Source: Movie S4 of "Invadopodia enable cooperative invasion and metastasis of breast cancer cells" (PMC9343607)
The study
The authors mix two isogenic mouse breast cancer lines, 4T1 (metastatic in mice) and 67NR (forms primary tumours but does not metastasise), in 3D spheroids embedded in collagen I, and track how each line moves.

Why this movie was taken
It follows the 67NR cells in the vehicle control (DMSO from day 0). Spheroids were mixed at 1:50 4T1-mScarlet to 67NR-GFP. Only the 67NR-GFP signal is shown, in grey; the 4T1 cells are present but not displayed. Confocal, 10X objective. Three panels show the same spheroid, labelled All tracks, Edge track and Core track. The written description gives the middle and right panels in the opposite order; the on-screen labels are followed here. Edge means a track starting within 30 µm of the spheroid-collagen interface; core means any other. Coloured lines are tracks; circles appear to mark tracked cells. Clock in hh:mm, 00:00 to 44:40, with recording starting about 10 h after embedding. Scale bar 100 µm.

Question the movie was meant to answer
How do 67NR cells move within a mixed spheroid, and does it depend on where they start?

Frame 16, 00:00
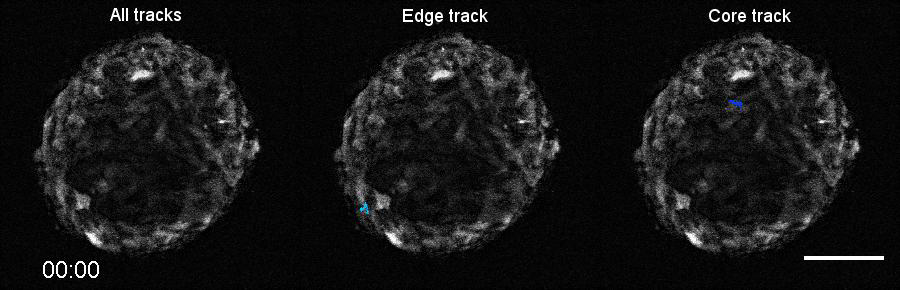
The spheroid is a model tumour of about 280 µm, made almost entirely of GFP-labelled 67NR cells, with roughly one undisplayed 4T1 cell for every fifty, embedded in collagen I. 67NR cells come from the same tumour lineage as 4T1 but do not metastasise in mice. In culture they are the more mesenchymal line, with N-cadherin and vimentin but no detectable E-cadherin (PMC11391819), so N-cadherin contacts could help hold this mass together. In spheroids generally, adherent cells can crawl past one another by actomyosin-driven shape change. To invade, a cell must also grip collagen fibres through integrins and squeeze between them or cut them with matrix metalloproteinases. Edge cells touch this matrix, whereas core cells touch mainly neighbours, so the tracks test whether starting position shapes movement, here with only the DMSO vehicle.

About 10 h after embedding, the 67NR population is still compact and non-invasive: its boundary is round, with a few cells bulging from it but no strands entering the collagen. Many rim cells appear flattened along the interface, which may reflect tension at the spheroid surface. GFP is stronger at the rim and patchy inside. Light scattering or uneven expression could explain this, so the dim core need not be empty or dead, and at 1:50 4T1 cells alone could hardly account for it. One short edge line and one short core line are drawn before any cell is circled, so they do not yet report movement.

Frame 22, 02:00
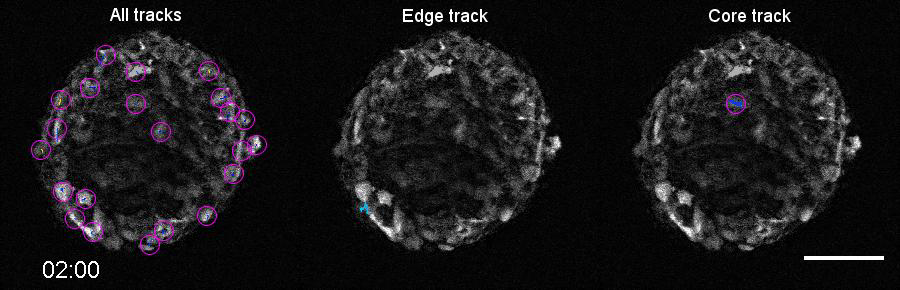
The 67NR cells mostly jiggle in place, and the spheroid keeps its round, closed boundary. Most tracked cells stay within a few micrometres, as expected when adhesions to neighbours let cells change shape without much net displacement. One rim cell at the upper left does move, creeping roughly 15–20 µm toward the margin. On the left, an elongated rim cell's tracked centre jumps about 12 µm along the interface only at 02:00, too briefly to count as crawling. Cells on the right bulge out but stay attached, with no strand entering the collagen.

At the lower left, a rim cell that was a tapered wedge at 01:40 is a larger, brighter ball by 02:00. It could be preparing to divide or moving into focus; no division is visible. The added circles probably mark new track starts, not new cells, and the dim core supplies few.

The lone edge and core lines are whole tracks drawn in advance, since the core cell is circled only from 01:20. Their short span therefore suggests confined motion in both.

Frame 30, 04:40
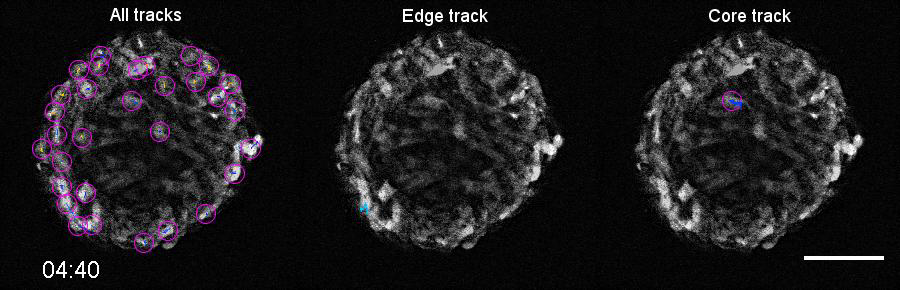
The 67NR cells are remodelling their shapes and contacts at the rim without leaving the spheroid, whose outline stays round and about the same size. At the lower left, the rounded cell is still a ball about 22 µm across at 02:20, then within 20 minutes becomes two adjoining lobes about 30 µm long with a notch between them. The lobes lengthen together to nearly 40 µm by 03:20 and lie along the margin by 04:40. Rounding followed by sudden bilobing is what cytokinesis would look like, so division is a good candidate. The lobes never visibly part and chromosomes are unlabelled, so respreading beside a neighbour remains possible. Nearby cells now curve around a dark gap, which could hold an undisplayed 4T1 cell, a dim 67NR cell or no cell.

On the right, the protruding cells broaden and stay joined to the rim. This may be a local test of the matrix, but no strand advances into it.

The example core cell drifts only about 5 µm, and another tracked interior cell hardly moves. Adhesion and crowding probably confine them. More circles appear, mostly near the rim, so the core is still sparsely sampled.

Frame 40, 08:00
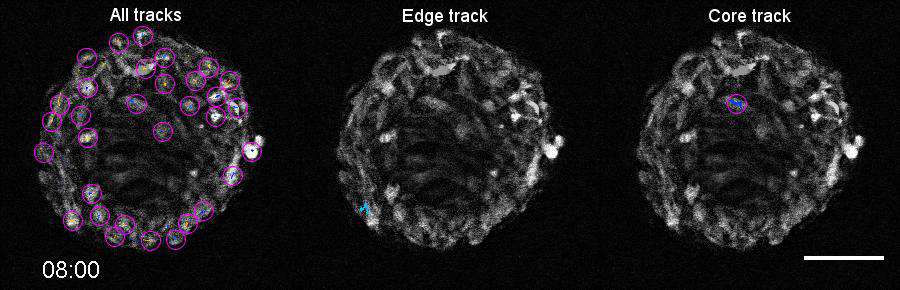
The 67NR cells mainly rearrange along the spheroid surface, while one interior cell goes through a division-like change. This left-of-centre cell, nearly 60 µm inside the margin, brightens and becomes a ball about 20 µm across by 07:00–07:20. At 07:40 it is abruptly a two-lobed body about 25 µm long. Such a sequence fits mitotic rounding and cytokinesis, though no separate daughters or chromosomes are resolved, and early death remains possible.

After about 05:20, two neighbouring upper-left rim cells shift roughly 15 µm along the interface in the same direction. They may be crawling over collagen while adhered together, or being carried by local tissue flow.

At the lower left, the ring of cells around the dark gap opens and the gap is lost as cells intercalate or leave the focal plane; its occupant remains unknown. The right-hand protrusion becomes compact, with bright, rounded lobes. This could be retraction, rounding before division or injury, but not invasion, as no strand follows.

The core example ends only about 4 µm from where it was, and other interior cells shift 0–7 µm. The largest shift belongs to the rounding cell, so only part of this can be passive carriage. The edge example is uncircled here, so its line cannot report its current motion.

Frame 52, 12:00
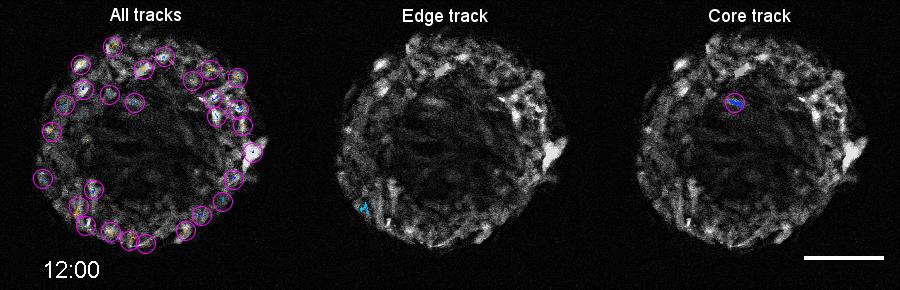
The 67NR cells keep sliding along the spheroid surface without leaving it. Several upper-left rim cells shift roughly 8–12 µm in the same direction along the interface, while right-rim cells stay nearly still, so this is local streaming rather than whole-spheroid rotation or stage drift. At the lower left, a tracked rim cell instead moves roughly 15–20 µm along the margin and inward, showing that rim cells need not head into collagen.

The right-hand protrusion, lobed until about 10:00, spreads into an angular, pointed shape by 10:40 and remains broadly attached. This weakens the injury reading and suggests renewed adhesion and actin-driven protrusion, perhaps probing the matrix, but no strand advances.

The interior cell that became two-lobed at 07:40 is now a single shrinking body. Its bright area falls by half by about 09:00 and it has nearly vanished by 11:40. A daughter leaving the focal plane would explain this, but so would the shrinkage of a dying cell. The core example again barely moves. Another interior track ends as its cell dims, and the centre darkens, so core motility is becoming harder to sample; no outward migration is seen.

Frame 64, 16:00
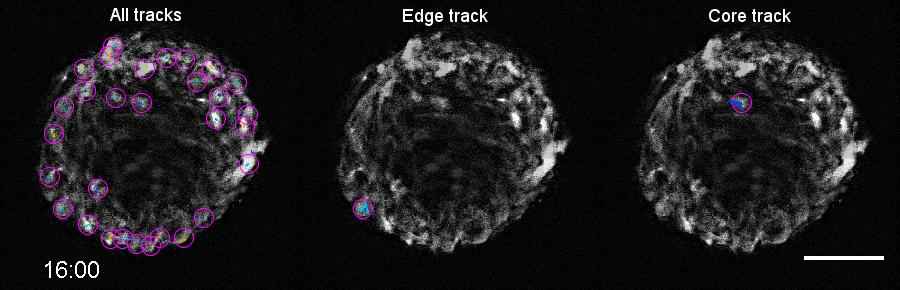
The 67NR protrusion on the right spreads along the spheroid surface rather than advancing into the collagen. The compact, pointed mass lengthens down the margin from about 13:20 and by 16:00 forms a bright band with only a small outward tip, which reaches no farther than before. Two tracks mark it from 14:00 to 15:40, so it may hold two neighbours sliding apart. Division is possible, but the signal is so strong that it flattens inside the mass, so no mitotic figure could be recognised there. Stronger adhesion to neighbours than to matrix would favour this spreading.

At the upper left, a blunt bulge brightens and broadens around 14:40–15:20, then persists without becoming a strand. It could be another local probe, or cells moving into focus.

The edge example, now tracked from 12:20, stays within about a cell width, so a rim position alone does not make it invasive. The core example and its interior neighbour shift together by roughly 7 µm while the outer boundary holds, again fitting carriage by slow tissue flow better than independent crawling.

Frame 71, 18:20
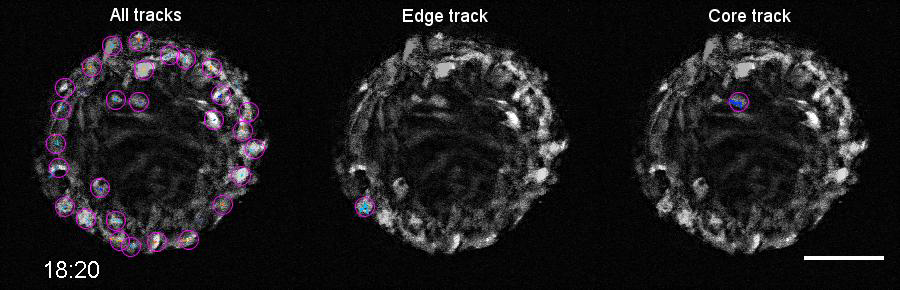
The 67NR cells keep exchanging positions along the rim, and none leaves for the collagen. On the right, the bright band resolves into two tracked bodies, whose centres separate along the margin from about 25 to 35 µm between 16:20 and 18:20. This gradual separation supports the earlier idea of two neighbours sliding apart, although an unresolved earlier division could also have produced them. The upper body keeps its outward tip, which gains no ground, so contact with the matrix is not becoming invasion.

In the upper right, bright cells just inside the rim show a tapered process pointing toward the core, clearer from about 17:00. It is probably an actin-driven extension between neighbours, so protrusive activity need not be aimed at the collagen.

On the lower left, 67NR cells now border a round, cell-sized dark gap capped by bright cell material. An undisplayed 4T1 cell could occupy it, but so could a dim cell or fluid. Both example cells shift only a few micrometres and stay confined.

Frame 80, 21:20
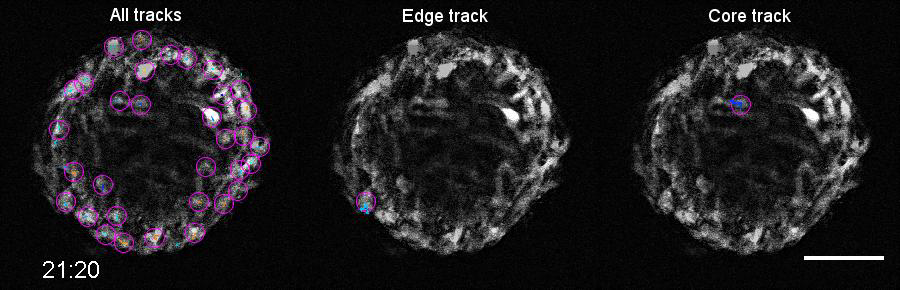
The 67NR cells draw the surface into new shapes but stay one closed mass. At the lower right, the bright band on the margin thins out as elongated cells line up along a straighter edge, clearest from about 20:20, leaving the outward tip as a corner. The cells may be pulling on one another along the interface, though out-of-plane flow could also straighten it. The tip advances no farther.

At the upper left, the blunt bulge shrinks to a small, rounded body, so this protrusion has probably retracted or left focus. Two rim tracks just below draw closer together, against the earlier shared streaming direction.

At the lower left, the cell capping the dark gap shifts about 9 µm inward and its track ends beside a neighbour's, while the gap disappears. Its contents remain unidentified; this needs no 67NR cell to invade.

The bright upper-right cell becomes teardrop-shaped, its inward process shorter. The edge and core examples each move only about 5 µm, still confined.

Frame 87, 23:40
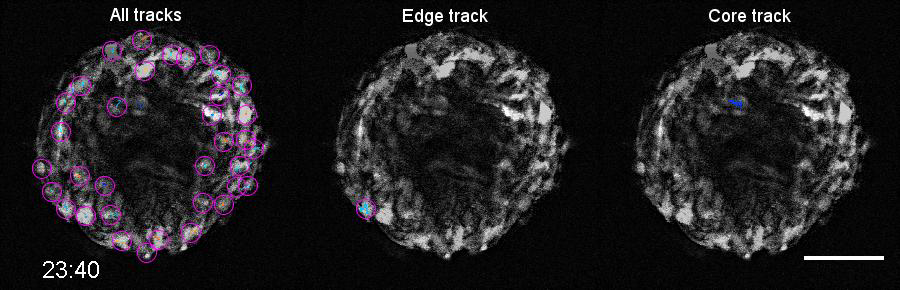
The 67NR cells keep changing shape inside a closed spheroid, and about halfway through the recording none has invaded the collagen. The bright upper-right cell loses its teardrop taper and rounds up by 23:00, then becomes wedge-shaped and irregular by 23:40, with its inward end drawn out again. This could be a contractile pause followed by respreading, or rounding for division, but no separate daughters are resolved. Its neighbour at the rim becomes a compact, bright block from 22:00 and stays in place.

At the lower left, the edge example shifts only about 7 µm along the margin, while the cell beside it becomes rounder and brighter. Small rounded bodies on the left and bottom margins gain tracks late, but they remain attached; they may be blunt protrusions or cells entering focus.

The core example's circle disappears after 23:00 as its cell dims. Its roughly 22-hour track spans only about a cell width, supporting confinement, though a single cell cannot establish an edge–core difference.

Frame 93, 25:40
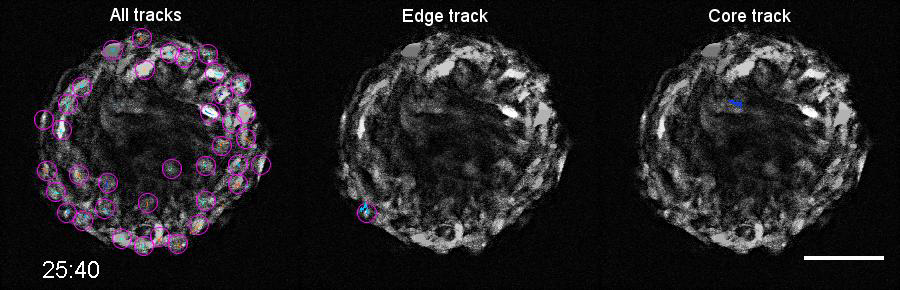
The 67NR cells keep flattening along the collagen interface instead of crossing it. On the right, the outward tip gives way to a thin, bright sliver of cell lying parallel to the margin, emerging around 24:20–25:00 and then holding its place. A probing cell may have spread along the surface, where tension and neighbour adhesion favour alignment, although a cell entering the focal plane would look similar.

At the lower left, the round, bright cell beside the edge example loses its compact shape from about 25:00, dimming and shifting slightly along the margin. No daughters separate, so respreading or a change of depth fits better than a resolved division. The edge example itself moves only a few micrometres. The bright upper-right cell contracts from a jagged, drawn-out form into a smooth ellipse, continuing its shape changes in place.

Two dim interior cells gain tracks at 24:20–24:40 and barely move, adding modest support for core confinement. They probably became detectable there; neither is seen travelling in from the rim.

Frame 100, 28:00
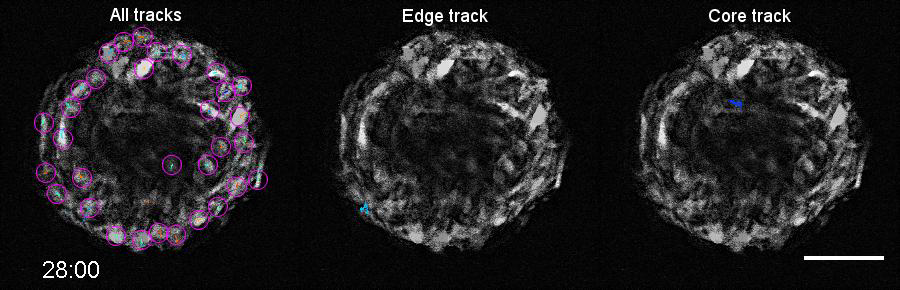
The 67NR cells keep reshaping against their neighbours while the spheroid boundary holds and no strand enters the collagen. The bright upper-right cell stays a compact ellipse until about 26:20, then dims and draws out a thin process toward the rim, reaching the compact rim cell by 28:00 as that cell becomes angular and pointed. This is probably renewed actin-driven protrusion after the rounded phase, now aimed outward but ending at a neighbour rather than in matrix; no division is resolved.

On the left, an inner rim cell slides roughly 10 µm along the margin as a bright crescent. On the right the thin sliver glides about 14 µm along the interface while staying parallel to it, so contact with collagen supports movement along the surface rather than across it. At the lower left, a tracked rim cell shifts nearly 20 µm, partly inward.

The edge example's circle is gone by 27:00, its whole track spanning about a cell width. Several dim interior tracks also end, one after 27:20 having barely moved. These cells probably faded or changed depth, since none is seen leaving, but core sampling shrinks again.

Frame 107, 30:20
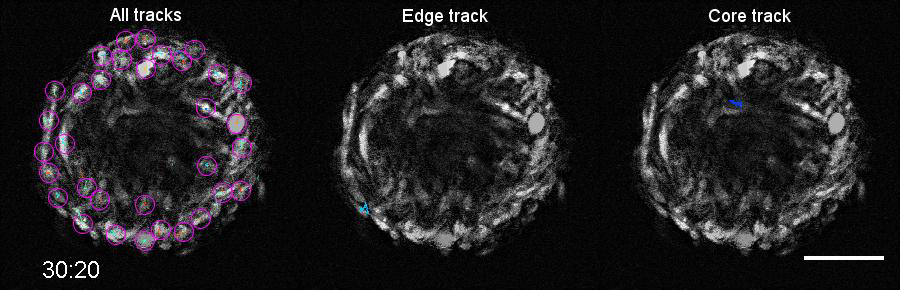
The 67NR cells still rearrange within a closed spheroid, and a right-rim cell now rounds up without detaching. This cell, angular at 28:40, is compact by 30:00 and a smooth ellipse by 30:20. Loss of its pointed contacts and rising cortical tension could explain this, as in entry to division. No daughters are seen, and its GFP signal is saturated, so chromosomes could not be made out inside it. Its inner neighbour keeps a thin process pointing toward it.

At the lower left, a rim cell slides roughly 15–20 µm along the margin between 28:20 and 30:20, among the larger shifts so far, yet stays on the surface. Cells on the left edge line up as a slender, elongated band, so contact with collagen again favours alignment over entry.

The lower-right sliver loses its track by 29:00 and fades, probably through retraction or leaving focus; no strand replaces it. One interior cell's track ends after 28:40, but a faint body remains in place, supporting loss of detectable signal rather than migration away.

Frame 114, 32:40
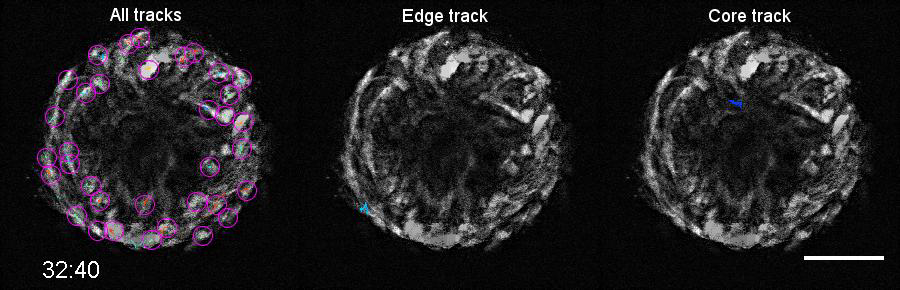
The 67NR spheroid stays closed, and the right-rim rounding is brief. The smooth ellipse of 30:20 turns irregular by 30:40. A second tracked body appears on its inner side at 31:00, and by 32:40 the pair's centres lie about 20 µm apart, with the rim body stretched along the interface. Rounding followed by two adjacent bodies resembles division, but the inner body grows as a swelling at the end of the neighbour's process, thickening step by step from 30:40 to 32:00 while the rim body stays whole. The neighbour extending and bulging therefore fits better, although a division hidden by the saturated signal cannot be excluded.

At the lower right, a rim cell slides roughly 15 µm along the margin by 31:00, after which crowded tracks make its identity uncertain. Small elongated bodies there gain tracks from about 32:00, but they lie against the surface and were already faintly visible, so they are not an invading strand.

Along the bottom, cells merge into a flatter, more continuous band, probably through spreading. A faint radial extension grows clearer inside it, pointing toward the core, while the tracked interior cells barely move, still confined.

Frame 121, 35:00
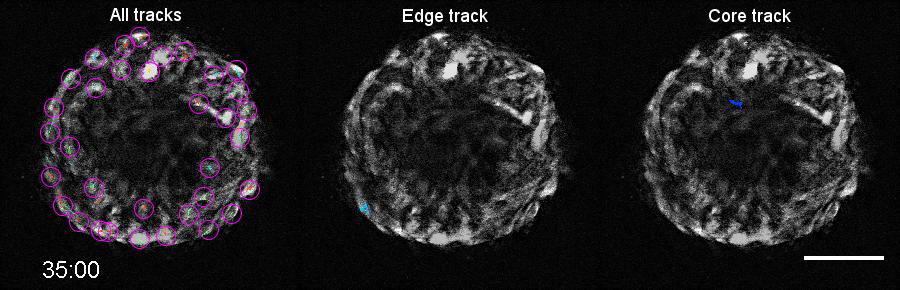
The 67NR cells still slide along the spheroid surface, and none enters the collagen. At the left margin, a rim cell moves roughly 15–20 µm along the interface, mostly before 34:20. A second tracked body appears behind it at 33:40 within the slender band, and their centres separate. Neighbours sliding apart or a band of joined cells resolving would fit; no mitotic figure supports division.

On the right, the inner body and its process now form one long, straight rod of roughly 40 µm, while the rim body slides down the margin. A new track starts farther in, at the rod's inner tip, at 33:00 and replaces the older one by 33:40. From then on the two ends stay about 37–38 µm apart, so the rod is already extended and holding rather than still lengthening. Its continuity again favours an elongated neighbour over a division, with protrusion aimed inward.

Near the top, a cell extends a tapered process toward the core, clearest at 33:40, then looks compact by 35:00, probably after retraction. Several left-side inner tracks end as their cells dim, but the remaining interior cells barely move, still confined.

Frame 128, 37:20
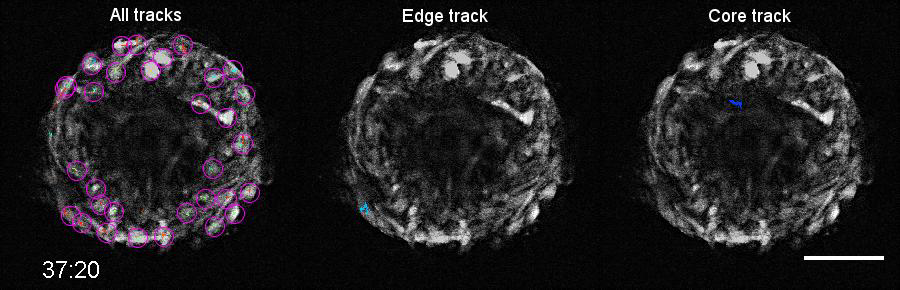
The 67NR cells remain mobile along the spheroid surface while the closed boundary holds. On the left, a rim cell glides steadily up the margin by roughly 25 µm, among the longest shifts so far. A track just behind it ends near its starting level, so this is not a whole-rim rotation. Nearby cells lie in curved bands parallel to the interface, probably guided by surface tension and neighbour contact.

On the right, the rod's outer part becomes a broad triangle while its inner tip stays put. Their centres remain about 37–40 µm apart and the shaft dims but remains continuous, consistent with one polarised cell anchored at both ends or two joined neighbours. The rim body beside it dims as two tracks crowd together, leaving identity uncertain.

A right-side interior cell loses its circle at 36:40 and regains it at 37:00, nearly unmoved. A lost circle can therefore mean missed detection, which supports faded signal over migration and continued confinement.

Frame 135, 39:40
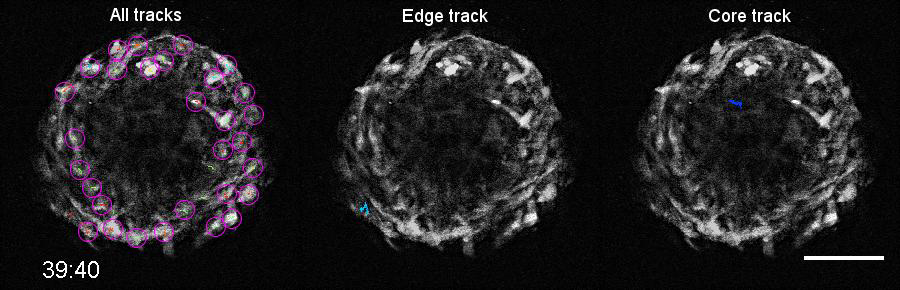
The 67NR cells keep shuffling near the rim, and for the first time some push clear projections into the collagen. Along the bottom, where the margin was smooth until about 37:00, a blunt finger emerges by 38:00 and stands roughly 20–25 µm beyond the neighbouring surface by 39:20. A thinner spike starts from the lower-left rim at about the same time. Both stay rooted in the spheroid, so these cells are probably extending actin-driven protrusions that grip the matrix, an early step of invasion. Cells tilting into focus could exaggerate their suddenness.

Near the top, the compact bright cell changes abruptly between 39:00 and 39:20, becoming a smaller body with jagged lobes that remain at 39:40. Contractile blebbing, early apoptosis or a partial exit from focus could explain this; no separated daughters are resolved.

On the right, the rod's shaft thins to a dim thread while its inner tip remains as a bright point, and the tracked ends separate by about 6 µm. One cell may be stretching between two adhesions, or two joined cells may be losing contact, but no break is clear.

At the lower left, a rim cell slides roughly 15 µm along the margin. A right-side interior cell loses its circle at 39:40 after barely moving, again probably through signal loss.

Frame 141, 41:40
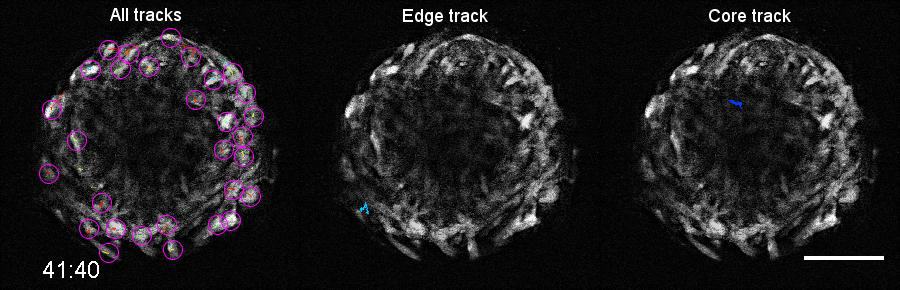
Several 67NR cells now project into the collagen from the lower rim. On the lower left, the spike lengthens into a slender cell body of roughly 40 µm by 40:40. By 41:20 a dark space of about 10–15 µm lies between its middle and the rim, while its upper end stays close to the spheroid. At the bottom, the blunt finger persists and a second appears beside it from 40:40. These cells are probably gripping and pulling on collagen: early, shallow invasion, with no long or multicellular strand.

On the upper left, a rim track shifts roughly 25–30 µm down the margin, with over half of that jump between 40:40 and 41:00 as an elongated cell brightens there. Several other cells change brightness then, so a focal shift or track swap may inflate this speed.

Near the top, the lobed cell breaks into small specks by 40:40 and loses most of its bright area by 41:20. This strengthens apoptosis as an explanation, although leaving focus remains possible. On the right, the rod's inner tip and thread dim while its outer body stays bright and in place, suggesting retraction or lost focus rather than a seen break.

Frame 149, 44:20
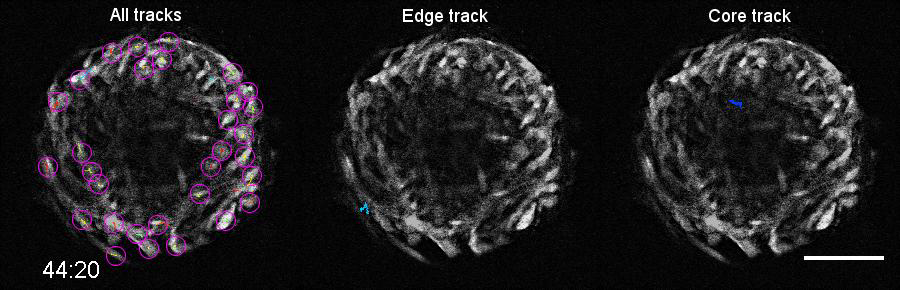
The main body of the 67NR spheroid is still one closed mass, but its lower rim is no longer smooth as it was at the start. Two or more blunt fingers stand out into the collagen. The slender lower-left cell still arcs alongside the rim across a dark gap, its centre moving only about 10 µm in this interval. The fingers hold their length rather than growing into strands, so the invasion stays shallow, perhaps because traction or matrix cutting is limited or has had little time.

On the upper left, two rim cells converge. One slides roughly 17 µm down the margin, mostly after 43:20, and the other creeps about 12 µm up it, so they are probably crawling individually among neighbours rather than being carried by whole-rim rotation. On the left, an inner cell drifts about 10 µm along the rim toward two newly tracked, slow neighbours.

On the right, a slender radial cell about 25 µm long emerges just inside the rim from 42:40 and brightens in place. It may be stretched between neighbours or entering focus. It has no track, a reminder that core motility is undersampled. The rod's inner track ends after 42:20 as that end fades.

The single examples span only about a cell width each, so they show no clear edge–core difference, and without a 67NR-only spheroid any influence of the 4T1 cells cannot be judged.

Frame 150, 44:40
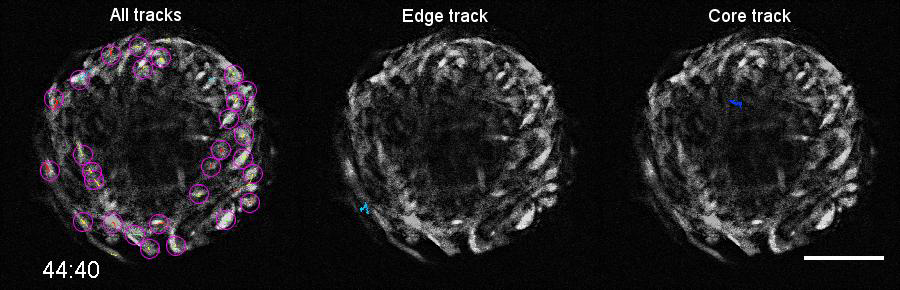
The 67NR population changes little in this last 20 minutes: the main mass stays closed, the lower-rim projections keep their places, and no new strand enters the collagen. Most tracked cells shift less than about 5 µm, and two inner cells on the left edge a little closer together, which is no more than local jostling among adhering neighbours.

The slender oblique cell below the lower-left rim loses its circle, yet its body remains almost in place, running alongside the spheroid across a narrow dark gap. Its lost track is therefore not a sign of departure, and its course favours shallow contact with collagen over outward invasion. The untracked radial cell inside the right rim also persists without moving.

Over nearly 45 hours the spheroid has widened slightly, from about 280 to 300 µm, through growth, spreading or the late projections. Tracks starting within 30 µm of the interface typically cover about 4–6 µm in 2 h, against nearly 4 µm for deeper starts. That is a modest rim advantage in this one spheroid. Few deep tracks move substantially outward, and the dim core limits how well they are sampled.

